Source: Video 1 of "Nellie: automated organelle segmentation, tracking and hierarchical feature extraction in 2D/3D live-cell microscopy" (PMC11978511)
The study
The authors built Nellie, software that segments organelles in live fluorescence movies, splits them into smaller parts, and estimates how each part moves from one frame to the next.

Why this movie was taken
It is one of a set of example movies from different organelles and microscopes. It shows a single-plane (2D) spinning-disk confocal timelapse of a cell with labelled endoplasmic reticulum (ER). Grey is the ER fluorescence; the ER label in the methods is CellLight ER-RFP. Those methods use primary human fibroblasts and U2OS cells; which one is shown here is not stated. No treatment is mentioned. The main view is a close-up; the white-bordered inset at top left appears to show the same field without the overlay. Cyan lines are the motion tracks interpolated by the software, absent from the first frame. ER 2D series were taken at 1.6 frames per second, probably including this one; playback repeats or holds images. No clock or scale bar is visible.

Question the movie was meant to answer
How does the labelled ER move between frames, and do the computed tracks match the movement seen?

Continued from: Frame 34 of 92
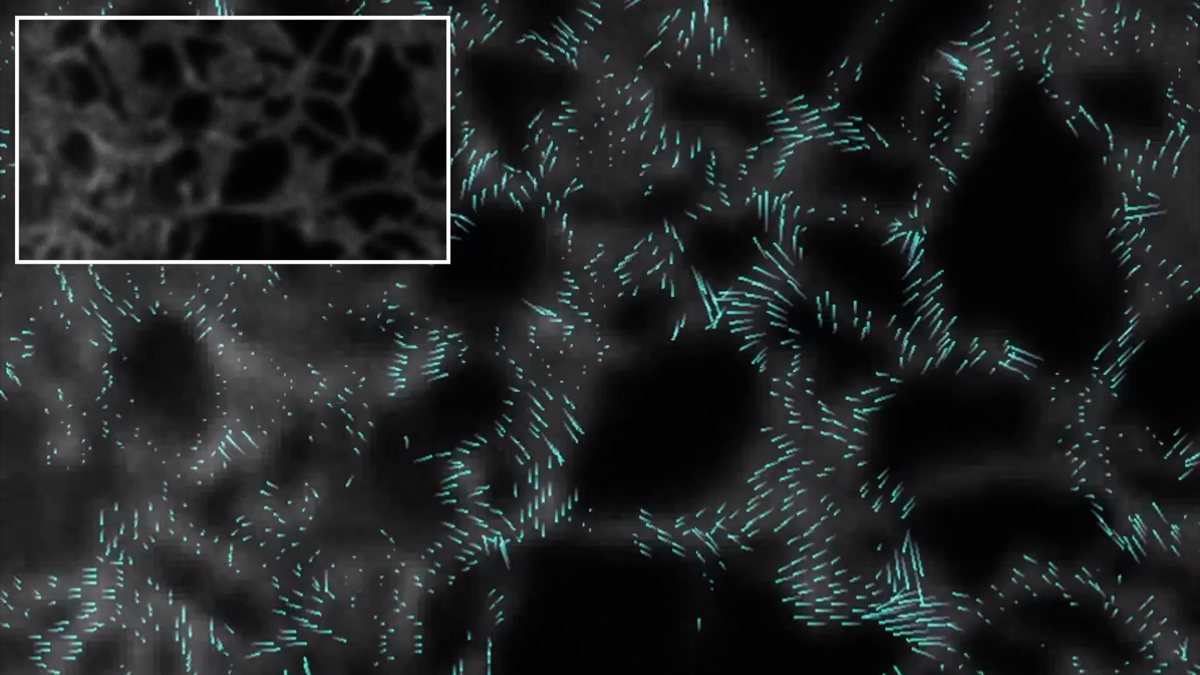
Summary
The ER is one continuous membrane system of tubules and sheets, joined mainly at three-way junctions. In other cells, motors and growing microtubules pull tubules, membrane tension slides junctions, and atlastins fuse contacts. Here the mesh stayed connected while polygons changed shape. The movie holds four acquisitions, shown forward (frames 1, 4, 10, 16), then backward (frames 19–31), with this loop repeated to the end. From the first to the second, a dim bridge appeared across the right-hand ER-free space, the round central space shrank by about a fifth, and nearby pores changed shape. In the third, the bridge's far end rose toward the junction above and merged with a broader ER patch, while the small pore above the central space widened. In the fourth, the bridge kept its course, that pore narrowed and shifted without closing, and the lower-left wall of the central space retreated.

Everything from frame 19 on is replay. At 1.6 acquisitions per second the four span about two seconds, if consecutive. No molecule driving the changes was visible.

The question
Partly answered. The ER moves by local shifts of junctions, walls and sheet margins, with no whole-field drift; frames 1 and 28 show this best. Typical wall shifts are about half to one blurred tubule width per step. Tracks agree with the ER in places: on the wall below the largest right-hand space they go up and then turn back as the wall does, they follow the sheet margin (frame 34), and they curve with the retreating wall (frame 16). Overall agreement is modest: for the first step, 43% of tracks lay within 30° of the local image displacement, against 35% by chance, and that comparison is itself ambiguous along uniform tubules. The bridge has no tracks because tracks start on ER present in the first acquisition, so its absence is a limit of this display and not proof of failure. Crossing segments below the sheet look like mismatches. During reverse playback, image and tracks are one acquisition apart at frames 22 and 28. Without a scale or ground truth, accuracy cannot be measured.

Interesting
First, the bridge spans its gap in one step without a visible tip, and no haze marked its course before. The gap is perhaps about 1 µm, inferred from tubule blur; new tubules in COS-7 cells grow at 1.09 ± 0.75 µm/s (PMC11494354), so rapid growth and fusion is possible, as is a tubule swinging in or rising into the plane. The division is clear, the mechanism uncertain. Faster volumetric imaging with labelled microtubules, with and without atlastin depletion, would separate these.

Second, the wall below the largest right-hand space bows out and swings back in successive steps. In MRC5 cells most tubules fluctuate sideways under tension and a minority are motor-driven (PMC5705721), while tension-driven junction drift in COS-7 cells is slow, about 0.03 µm/s (PMC11494354). Swaying or active pulling therefore fits better than steady sliding. The reversal is secure, the force speculative; fast imaging before and after ATP depletion or microtubule loss would test it.

Third, the hairpin at upper right keeps its form through all four acquisitions while nearby polygons reshape. It may be anchored, perhaps to a microtubule or another organelle, or simply lie under little tension. Persistence over this short span is fairly secure, anchoring speculative. Colabelling microtubules and mitochondria, then depolymerising microtubules or cutting the hairpin with a laser, would test this.

